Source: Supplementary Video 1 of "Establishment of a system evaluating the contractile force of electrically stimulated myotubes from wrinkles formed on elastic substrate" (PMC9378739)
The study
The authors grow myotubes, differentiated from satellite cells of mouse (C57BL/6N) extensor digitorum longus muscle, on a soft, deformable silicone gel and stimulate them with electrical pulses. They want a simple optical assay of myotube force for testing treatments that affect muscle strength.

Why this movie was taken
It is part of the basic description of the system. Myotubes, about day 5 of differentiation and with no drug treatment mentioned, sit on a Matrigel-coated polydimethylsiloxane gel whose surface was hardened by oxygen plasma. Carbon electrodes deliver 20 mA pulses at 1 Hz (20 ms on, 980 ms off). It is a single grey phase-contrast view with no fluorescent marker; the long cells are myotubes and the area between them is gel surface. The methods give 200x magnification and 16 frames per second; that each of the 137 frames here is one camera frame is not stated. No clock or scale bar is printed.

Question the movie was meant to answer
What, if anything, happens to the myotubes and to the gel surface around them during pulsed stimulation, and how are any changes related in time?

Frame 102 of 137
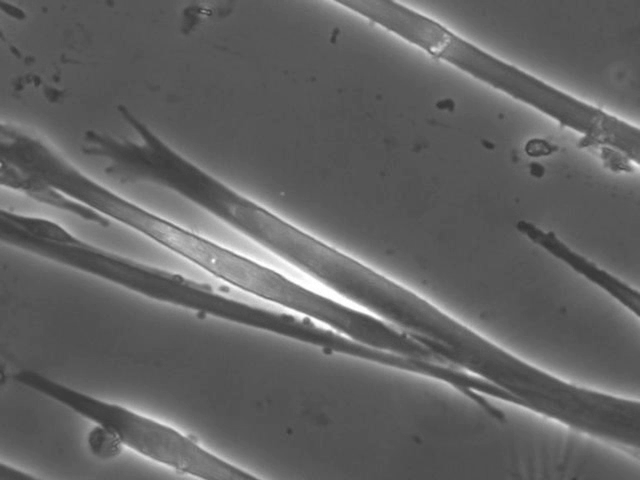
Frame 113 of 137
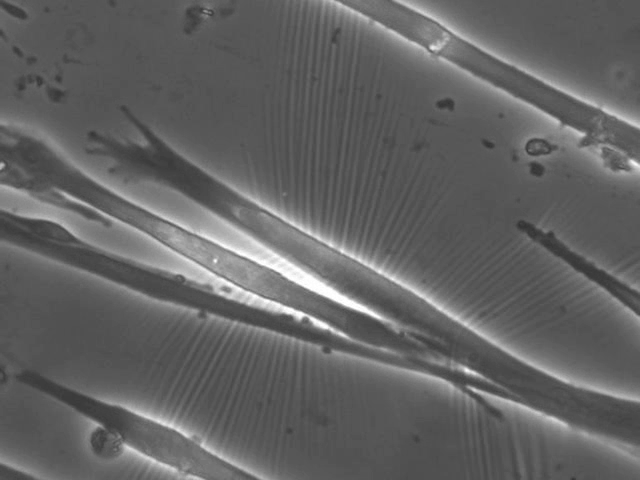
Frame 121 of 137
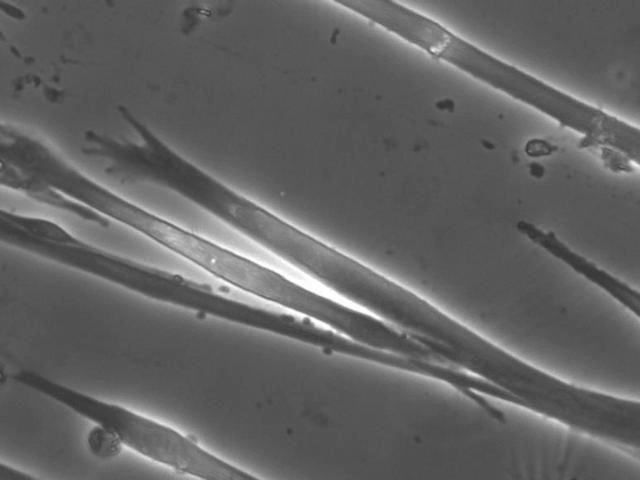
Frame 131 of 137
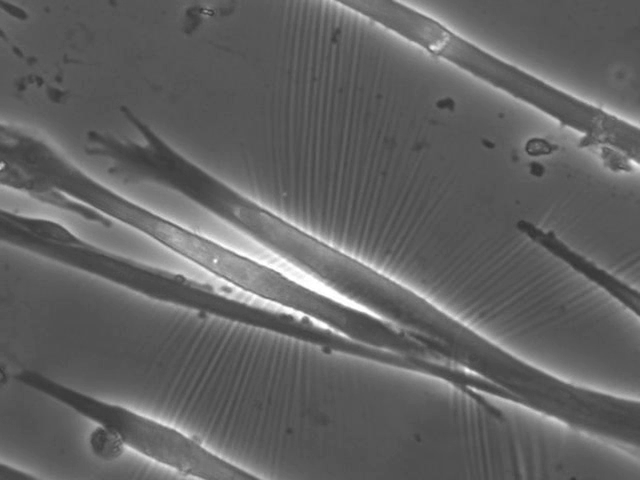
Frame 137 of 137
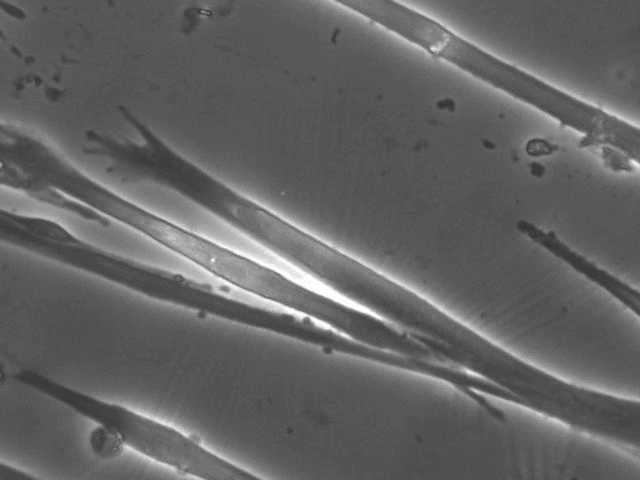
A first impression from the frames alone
The tapered neighbour releases its load later than the bundle in every twitch, which suggests a second contractile source on the shared skin. Seen: in each cycle the ridges near the bundle's convergence fade while those against the tapered cell and on its far side stay strong (78-82, 98-102, 117-121, 132-137). The cell's round body is still well displaced when the bundle's tip is almost home. Known: strain carried passively from one source should weaken with distance and fall with that source. Inference: the tapered cell probably contracts on the same pulse but clears calcium or detaches cross-bridges more slowly. Alternatives are a loosely attached body, a locally lower buckling threshold or slow gel recovery. For a wrinkle-based force assay, a ridge field could then mix two cells with different kinetics.

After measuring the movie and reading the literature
Neighbouring muscle cells relax at different speeds
In one movie of muscle cells on a shared soft gel, one tapered cell jerks with the main bundle at each pulse but slides back a little later in all six twitches measured; it may be pulling on its own, yet other places, including a strand of the bundle, also release late.

Two limits come first. Nothing here silences or detaches the bundle, so whether the tapered cell pulls is inferred; and its visible part is stretched, not shortened, at peak in six of six twitches. Everything below concerns one cell in one field.

What is seen: when a pulse arrives, the central bundle and the tapered neighbour at lower left jerk together and the gel wrinkles. Landmarks start within a fraction of a frame. The bundle's splayed tip is halfway home 5.44±0.16 frames after onset; the tapered cell's neck takes 6.46±0.22, its bump 6.94±0.26 and its round body 7.44±0.25. Bump and round body are later in six of six twitches, by about one to two frames, roughly 0.1 s or less if 19 frames make a second. Texture beside the round body falls about as late, so loose attachment is not the whole story.

The ridges agree only in part. On the tapered cell's far side they fade later than the upper and lower fans in six of six. On its near side one box is slightly late and the other early. The slowest fan, at 6.9-7.0 frames, lies beside the bundle, and debris on the bundle's lower strand falls at 7.42. Late release is spread over the field.

Is the cell a second source? More likely than not. In six of six twitches its bump and lower edge move farther than its own tip, the facing bundle strand and the gel to its right, though not farther than the distant left bundle end. A simple delay of bundle motion misses its body but fits its tip. Neck to bump drops 0.6-1.1 px below rest late in every twitch, while gel debris pairs move by 0.4 px or less; yet tip to bump is close to rest, and the lower bundle strand shows a smaller late shortening too. A pull from further right or off-frame would fit. A slow upward motion across the field could supply much of the lag, and I leave that rival about 30%. Calcium clearance and cross-bridge detachment are untested.

The paper pools all wrinkles into one length (Fig. 3c) and one half relaxation time, but says fields contain one to four contracting cells and lists this as a limitation. Relaxation times of single myotubes and uneven contraction along them are published (PMC10427763). Movie 4 cannot separate cell from gel, so there is no independent repeat. This is a modest caution about pooled wrinkle kinetics; detaching the bundle or imaging calcium in both cells would settle it.

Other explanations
1. Slow field-wide source (lower bundle strand, upper tube or off-frame cells) plus a fast one, tapered cell passive: about 30%. For: two modes hold 94.7% and 4.3% of displacement variance; a slow upward component occurs at every one of 24 tracked marks; debris elsewhere is as late. Against: the round body's slow x component is 3.3 px, gel debris at most 1.9; the fit is worst on the tapered body (0.37-0.39 px, against 0.03-0.12 at most gel debris).
2. Slow gel recovery as main cause: under 10%. For: the Movie 4 gel clump keeps about 20% ten frames after release. Against: left debris here falls early (5.53); a single lag fails; the authors say the silicone responds elastically at 1 Hz.
3. Loosely attached round body: may add to its own lag (it is later than the neck 36 px away), but texture at x=130-150 also falls late, 6.8-8.0.
4. Local buckling threshold: could shift ridge times, not landmark displacement.
5. Ridge bias or aperture error in tracking: possible at peak and along smooth edges; less likely late, when ridges have almost gone.

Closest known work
Nearest opened: PMC10427763 (passages): displacement and relaxation time of individual myotubes under light stimulation, and heterogeneity of contraction along the cell. Same: cell-by-cell kinetics, uneven contraction. Left as new: only that neighbours on one wrinkling skin start together and release at different times, in one field.
PMC9378739 (source, opened): same movie; pooled half relaxation time, one to four contracting cells per field; no local timing.
PMC3534077 (opened, passages): most C2C12 myotubes contract in step with 1 Hz pulses; in those passages relaxation is not compared between cells.
PMC9010416 (opened, passages): cell forces predicted from wrinkles in smooth muscle cells; no twitch in what I read.
PMC5331102 (not opened, abstract opening only): mechanical communication through matrix.

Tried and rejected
First tracking run gave no output; rewritten. Dense flow unreliable in ridges, used only as a picture. Gel patch 437,436 failed; gel 270,400 has low correlation, 0.53, so it is weak support. Patch 240,470 slid along the cell edge and was dropped. The single-lag model was rejected for the body, not the tip. The claim that near-side ridges stay strong longest was rejected: the right-hand fan is later and one near-side box is early. Bundle segments as control: they shorten 1.4-2.2 px at peak in three pairs, unlike the tapered cell, which counts against plain shortening there. Movie 4: ridge half-falls 88.5-89.9 where a fan was measurable, one left-hand patch at 96.4, two patches badly tracked.

